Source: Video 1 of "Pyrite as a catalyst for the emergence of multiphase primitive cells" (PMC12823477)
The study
The authors make cell-free droplets (coacervates, formed by liquid-liquid phase separation) from a 21-nt single-stranded DNA oligonucleotide, positively charged quaternized dextran and the small molecule TMB. They add ground natural pyrite (FeS2, particles about 13 µm), with or without hydrogen peroxide, and examine how the mineral and the droplets affect each other. No living cells are present.

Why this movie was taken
It is the condition without hydrogen peroxide, for comparison with droplets given both pyrite and peroxide. The file has no caption; the condition is inferred from the text and file order. The view appears to be bright-field, with no fluorescent marker mentioned for this movie. TMB is colourless and its oxidised form is blue. Single panel; a red box drawn on the frames marks a region of interest. The methods give imaging at 23 °C in glycine-HCl buffer, pH 4.07; exact concentrations for this movie are unsure. No clock is printed and the frame interval is not given. Scale bar 20 µm.

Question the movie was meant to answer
Without hydrogen peroxide, how do the droplets behave when they meet, and what do they look like inside?

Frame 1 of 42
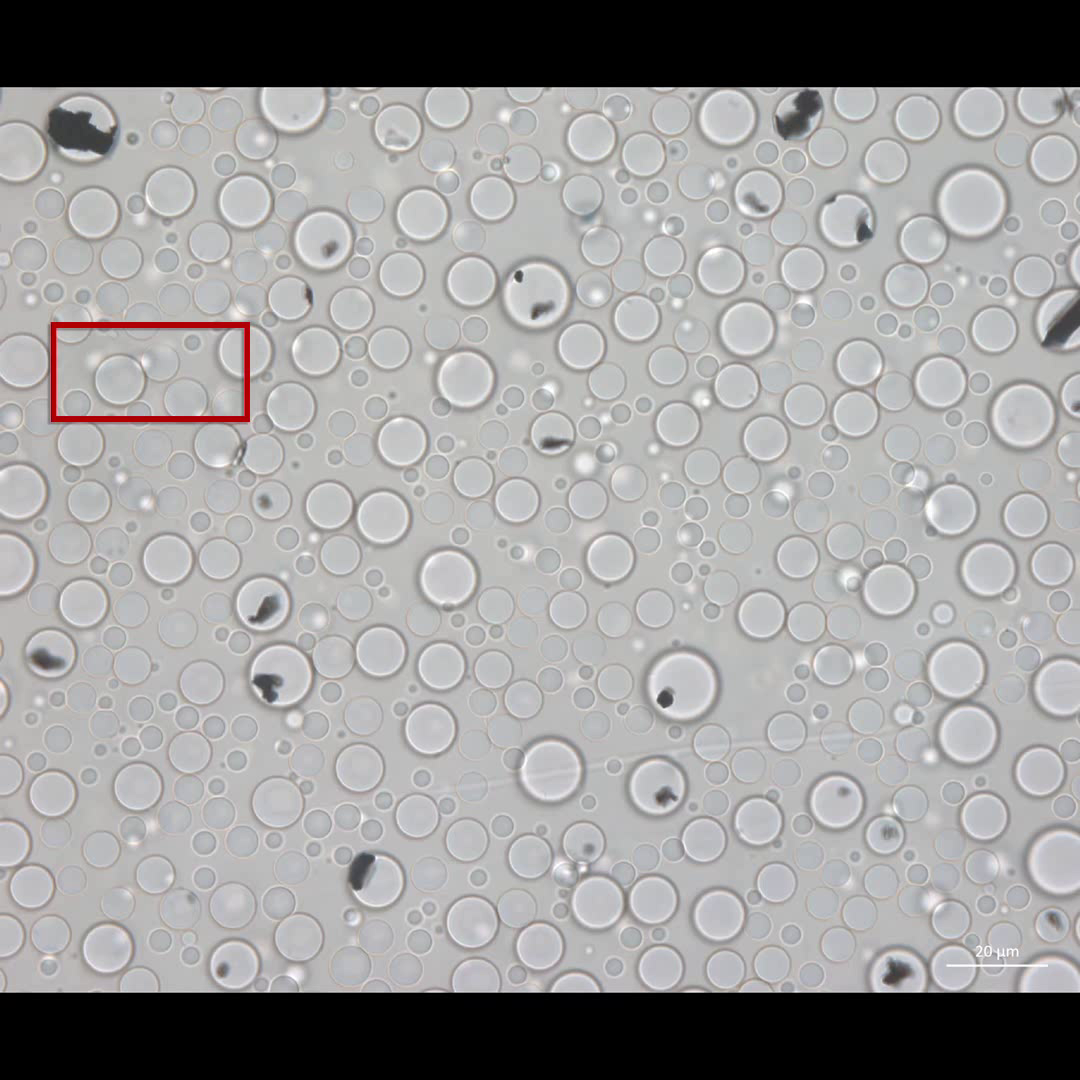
These cell-free protocells are coacervate droplets, in which the negatively charged phosphates of short single-stranded DNA pair with permanently cationic quaternized dextran and separate from the dilute buffer as a polymer-rich liquid. TMB is the redox-sensitive component: pyrite with peroxide can oxidise it, probably through iron-driven Fenton-like chemistry, and the charged product could bind DNA and change the droplets. This movie withholds peroxide, so it tests whether the droplets still behave as simple liquids: whether they merge and round up on contact, and whether their interiors stay uniform.

At the start the droplets are a dense, mixed-size population, roughly 2 to 15 µm across. Their circular outlines indicate that interfacial tension sets their shape, as expected of a liquid. Most interiors are even, without distinct vacuoles or subcompartments; bright spots near some droplets are probably out-of-focus neighbours. Opaque pyrite grains sit inside or at the edge of a minority of droplets, often large ones, suggesting that the coacervate phase wets the mineral. No obvious oxidised-TMB colour appears around them. Many droplets touch or overlap in projection, including in the boxed region, but different heights could explain overlap, so one frame cannot show whether they resist fusion or have yet to fuse.

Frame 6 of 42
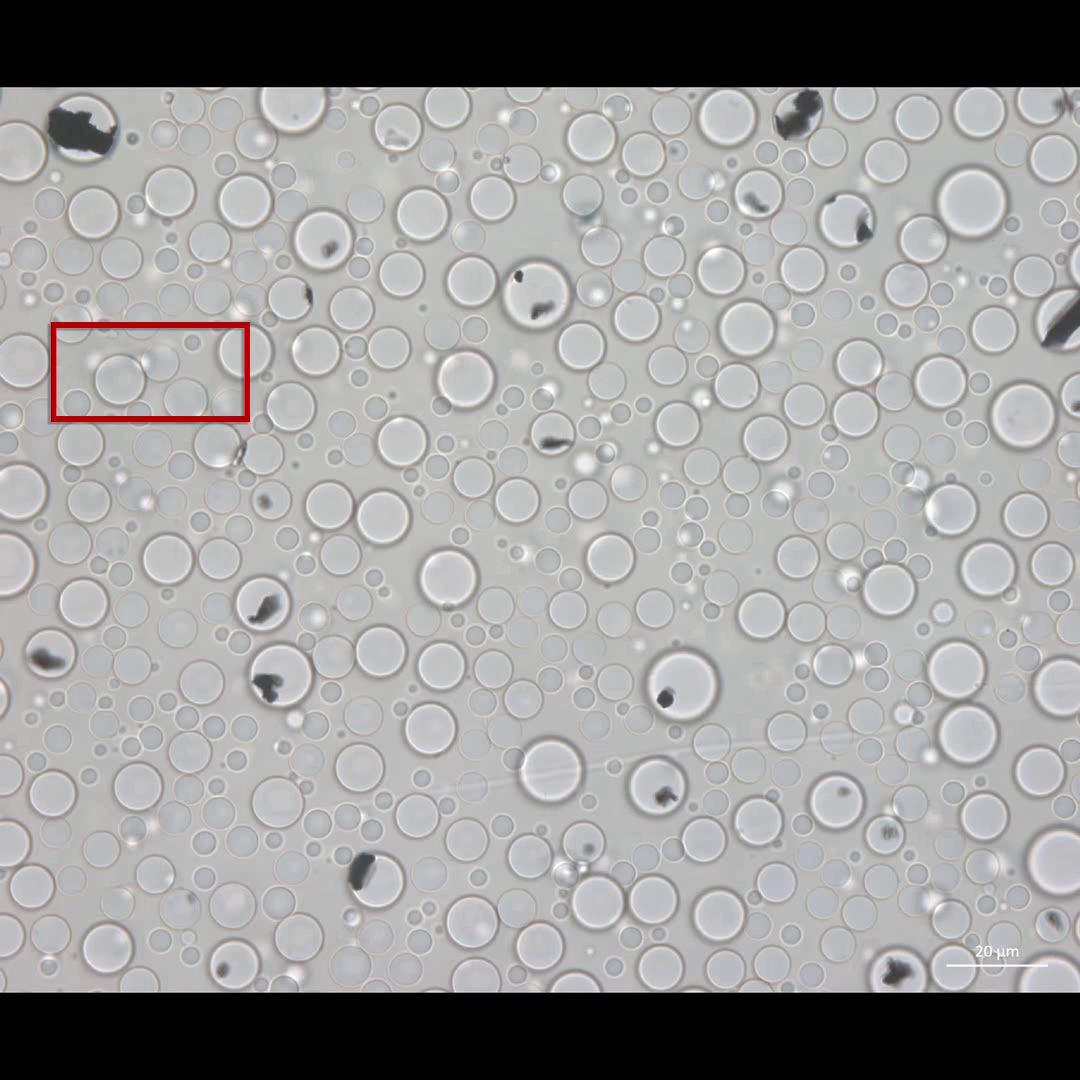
A small droplet has coalesced with a large, mineral-free neighbour that lies next to a pyrite-bearing droplet in the right half, so these droplets can already merge without added peroxide. At the start the small droplet sat out of focus against the large one's rim, where it acted as a bright lens. It is now gone, and the large droplet has widened from about 8.5 to 8.7 µm. That is roughly 7% more volume, what a droplet about 3.5 µm across would bring. The large droplet is circular and even inside, so interfacial tension had rounded it before this image was taken, and no joined intermediate was caught.

Elsewhere the population is quiet. Neighbours that touch or overlap, including those in the boxed region, keep separate circular outlines, either because they lie at different heights or because a film of buffer has still to drain between them. Other droplets show no measurable ripening or swelling. The pyrite grains keep their places, with no vacuoles in their hosts and no oxidised-TMB colour spreading from the mineral.

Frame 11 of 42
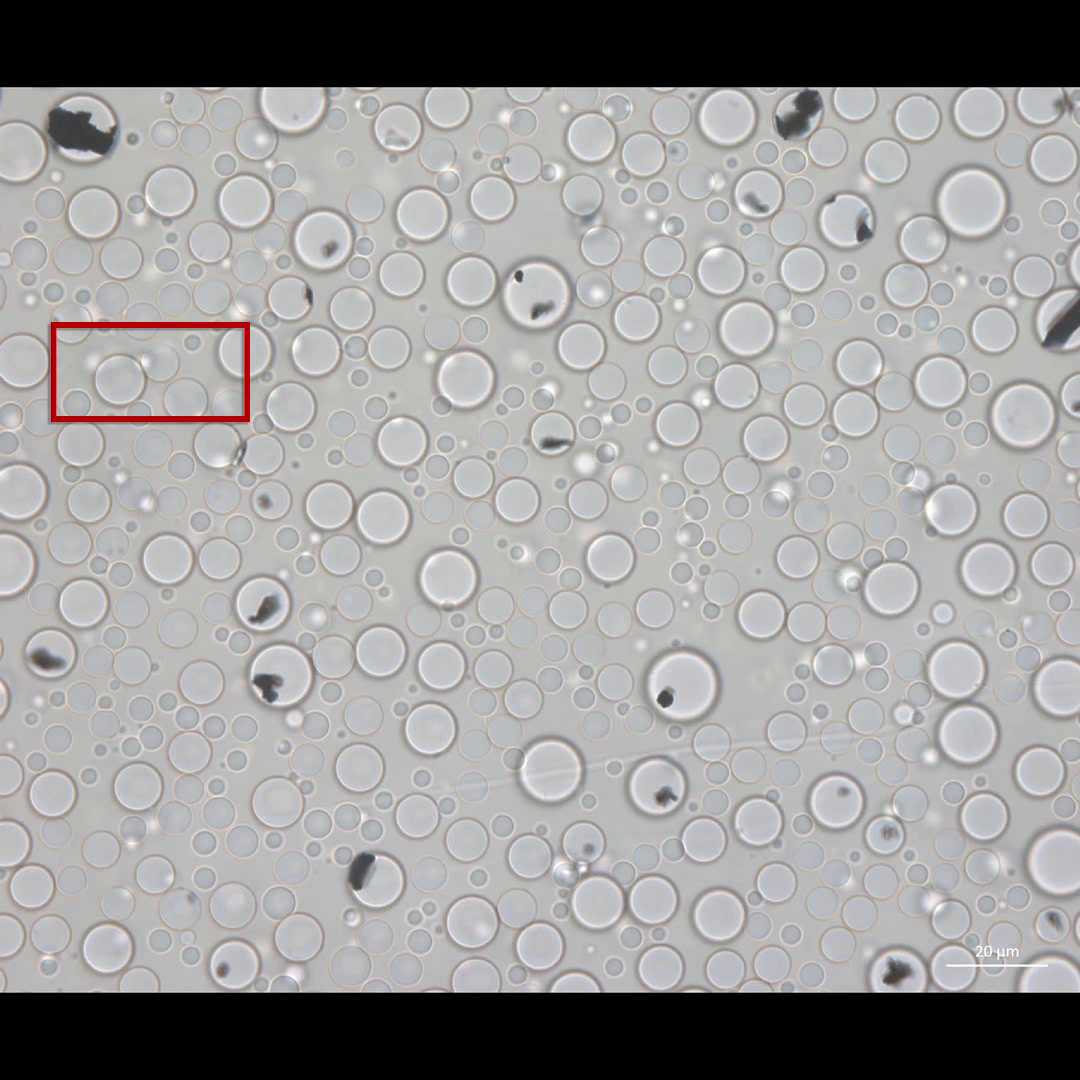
A large, mineral-free droplet in the right half has absorbed one of the three small droplets resting on its rim. The small neighbour, about 4 µm across, is gone, and the large droplet has widened from about 10.0 to 10.3 µm. Its centre has shifted by about half a micrometre toward where the neighbour sat, as expected when that volume is added on one side. It is still very slightly elongated, which suggests that interfacial tension has not quite finished rounding it, so the coacervate behaves as a liquid.

The other two small droplets still touch the same host and keep complete outlines. Resting against a large droplet is therefore not enough for fusion. Each contact probably waits for its own buffer film to thin and break, although differences in height could also keep some droplets apart.

The host interior stays even, with no trapped vacuole. The boxed droplets remain separate, and no oxidised-TMB colour spreads from the pyrite.

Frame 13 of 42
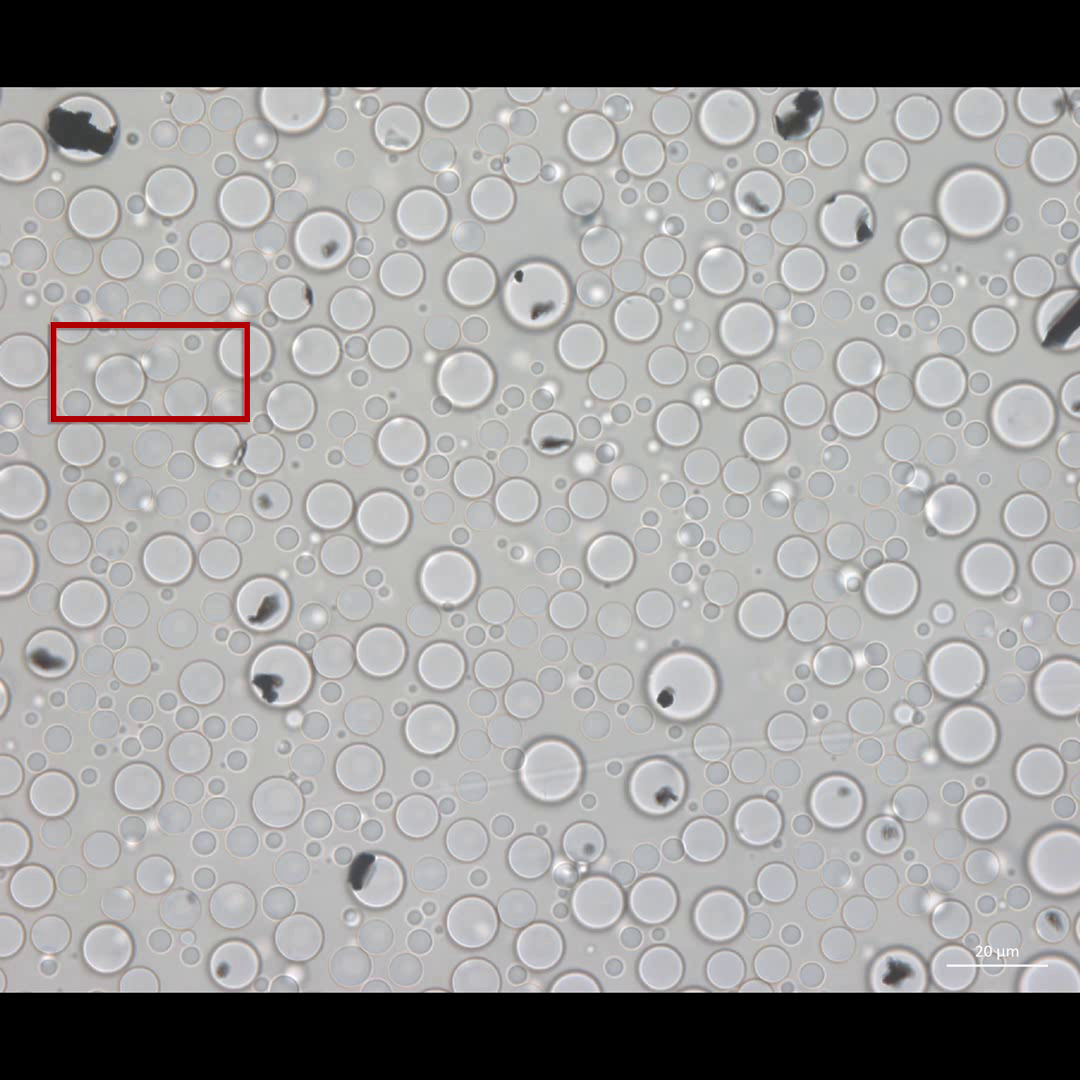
The droplets show no new state here, because the recording still holds the image seen at the previous note and no new moment of the system has been captured. The unchanged outlines therefore cannot show that contacts resist fusion or that the enlarged droplet in the right half has stopped relaxing.

That droplet still carries two small neighbours on its rim. The boxed pair and the two large droplets lying almost rim to rim are separate, interiors are even, and no oxidised-TMB colour spreads from the pyrite grains.

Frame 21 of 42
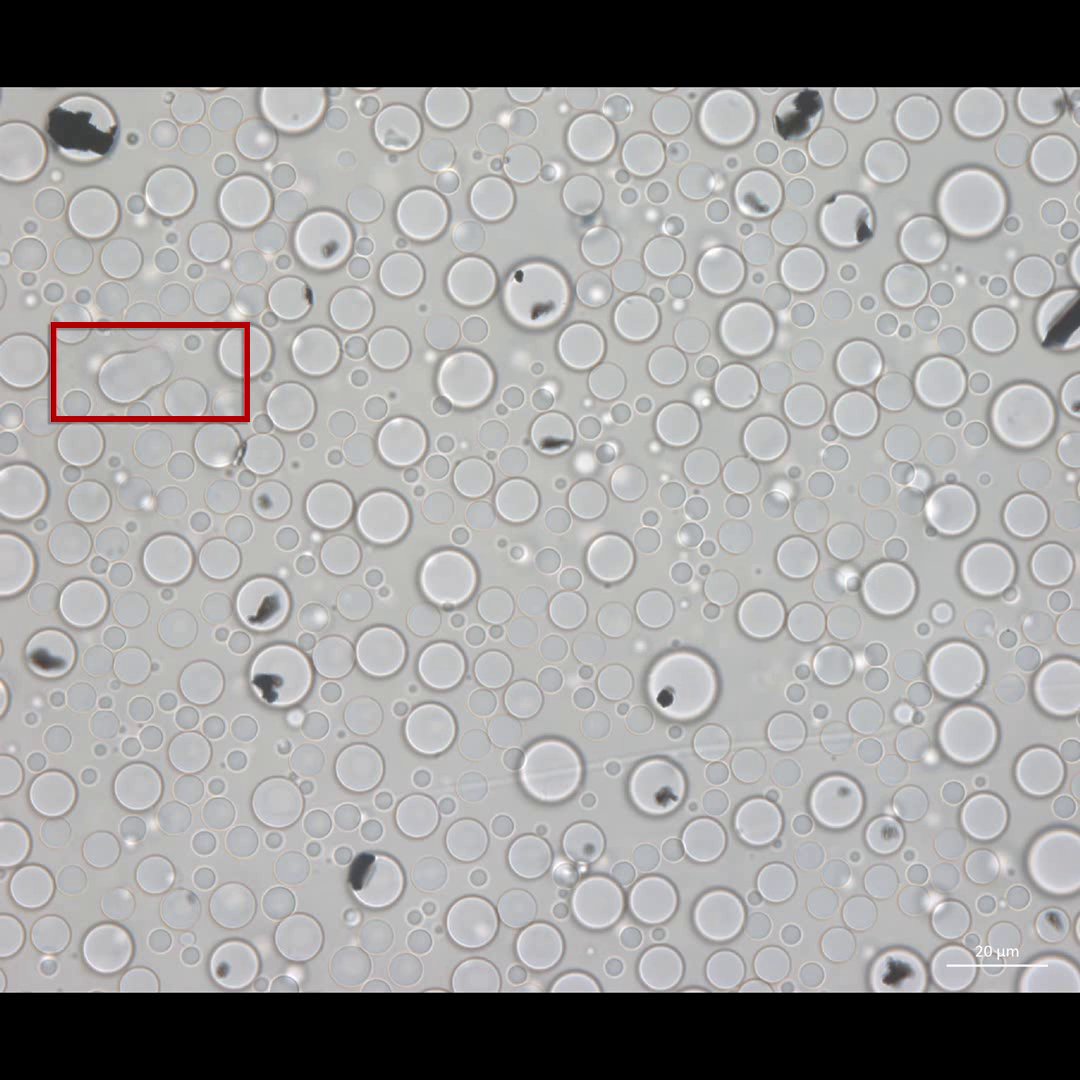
Two coalescences occur here. First, the large droplet in the right half absorbs a second of its small rim neighbours, about 3.5 µm across. Its volume is now about 11% above its starting value, which the two absorbed neighbours together account for. By the present frame it is again nearly circular and has drifted back toward its original position, while the third small neighbour stays separate on its rim.

Then the boxed pair, about 10 and 7 µm across, joins. The two keep separate outlines until just before the present image, which catches them as one peanut-shaped body with a broad, shallow waist and no visible wall between the lobes. The buffer film between them probably ruptured, after which interfacial tension widened the neck. A long wait followed by joining within one recorded step suggests that film drainage or final contact, rather than stiffness of the droplet interior, sets the delay.

The joined body looks even inside, with no vacuole, and no partner in either event held visible pyrite, so merging did not need a grain. Other close neighbours, including the large rim-to-rim pair, remain separate.

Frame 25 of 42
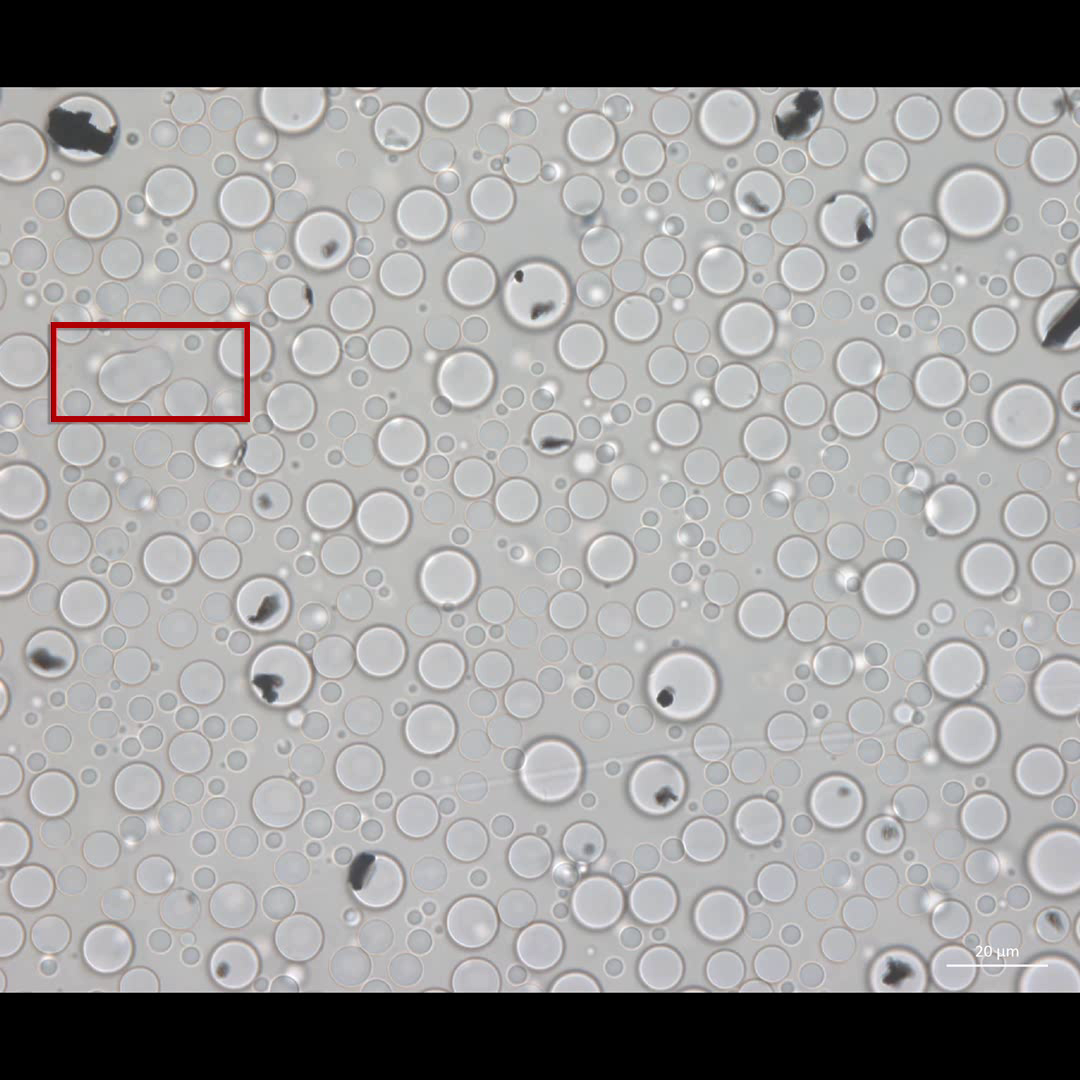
The fused boxed droplet shows no new stage, because the recording repeats the image of the peanut-shaped body and no new moment of the system has been captured. Its shallow waist and two unequal lobes are a single snapshot of a liquid partway through rounding. They give no sign that relaxation has slowed or stalled, and so say nothing yet about the coacervate's viscosity or its adhesion to the glass.

The snapshot does show that the neck had already opened almost to the width of the smaller lobe, with an even interior and no internal wall. The large rim-to-rim pair and other neighbours are separate, and the pyrite-bearing droplets show no vacuoles or spreading oxidised-TMB colour.

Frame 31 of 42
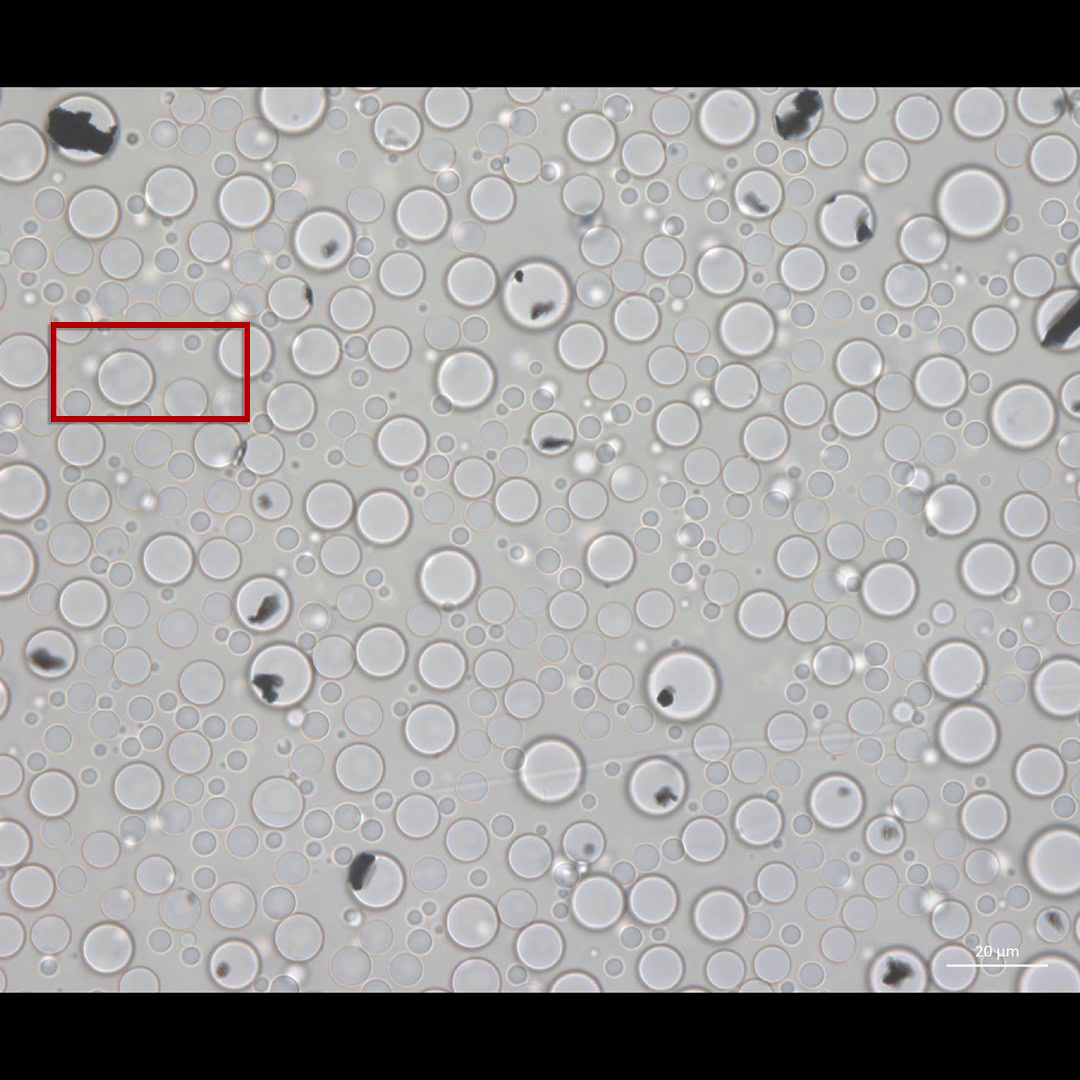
The boxed DNA-dextran droplet has finished coalescing. Interfacial tension has pulled the peanut-shaped body into a single circle about 11 µm across, what the combined volume of partners about 10 and 7 µm wide would give. The waist is gone by the next recorded image after the peanut shape, and the droplet then holds its form, as expected once its surface area is minimal. Rounding thus fits within one image interval, but that interval is unknown, so no viscosity can be inferred.

The smaller lobe retracts into the larger one, whose far edge barely moves, so light contact with the glass is possible, but not enough to block relaxation. The merged interior is even, without a vacuole or internal boundary. Bright-field reports refractive index, so this shows one shared outline and optical density, not proven mixing of DNA and dextran.

Another large, mineral-free droplet has probably absorbed a very small one lying over its rim. The bright cap there disappears and the host widens by a barely measurable amount, fitting a droplet about 2 µm across. Other close neighbours remain separate, and pyrite-bearing droplets show no vacuoles or spreading oxidised-TMB colour.

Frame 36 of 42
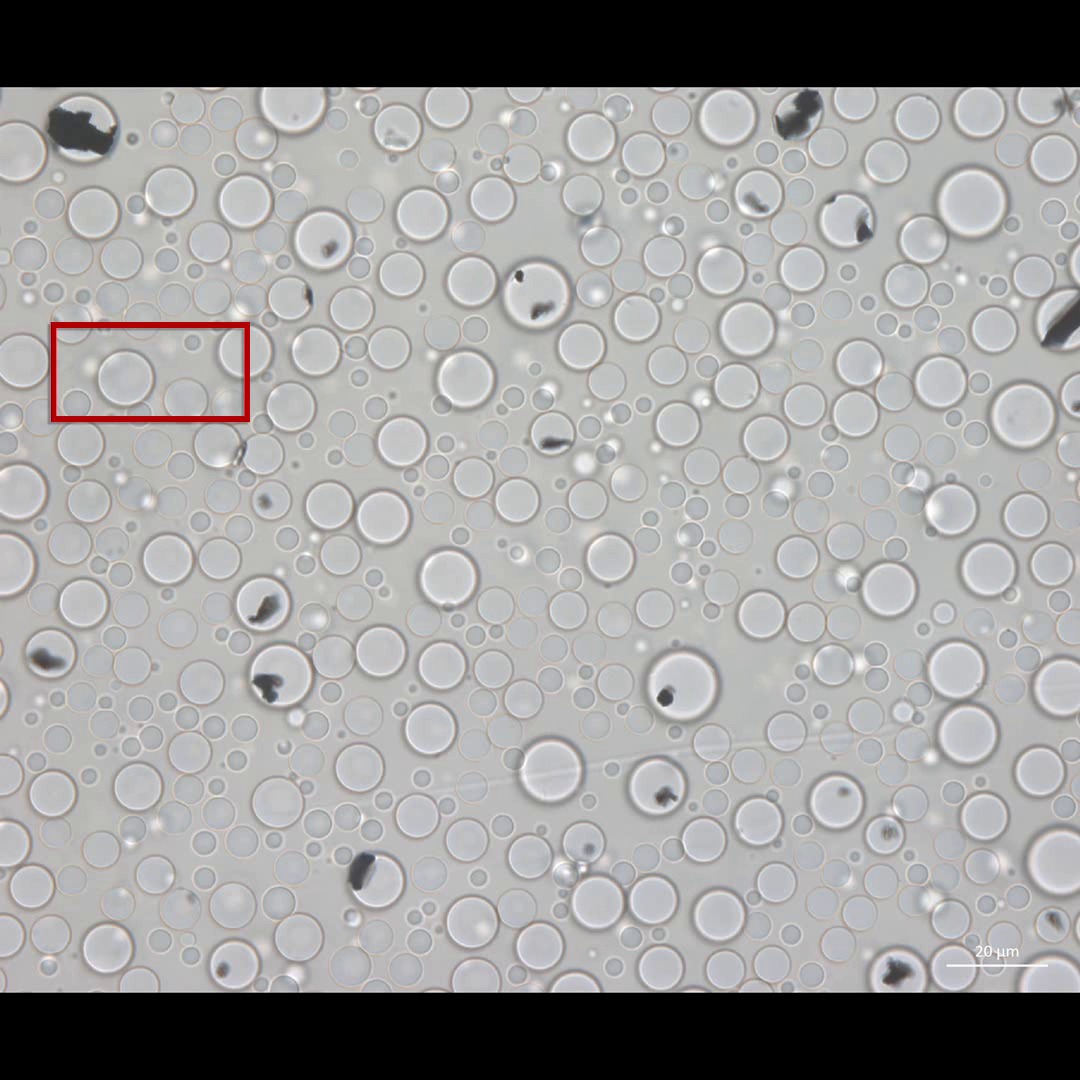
No droplet merged over this interval, in contrast to the earlier ones. The newly fused boxed droplet stays circular, as expected for a liquid that has already minimised its surface area, and it neither spreads nor splits again. Its interior remains even, so merging did not trap a lasting vacuole of buffer large enough to see.

The smaller droplet nearby in the box, the large rim-to-rim pair and the last small droplet on the rim of the enlarged host in the right half remain separate. Coalescence is therefore sporadic, with only a handful of events so far among hundreds of droplets, probably because most neighbours lie at different heights or still have buffer films between them. Pyrite grains hold their positions, and their host droplets show no vacuoles or spreading oxidised TMB, so the mineral without added peroxide is causing no visible restructuring.

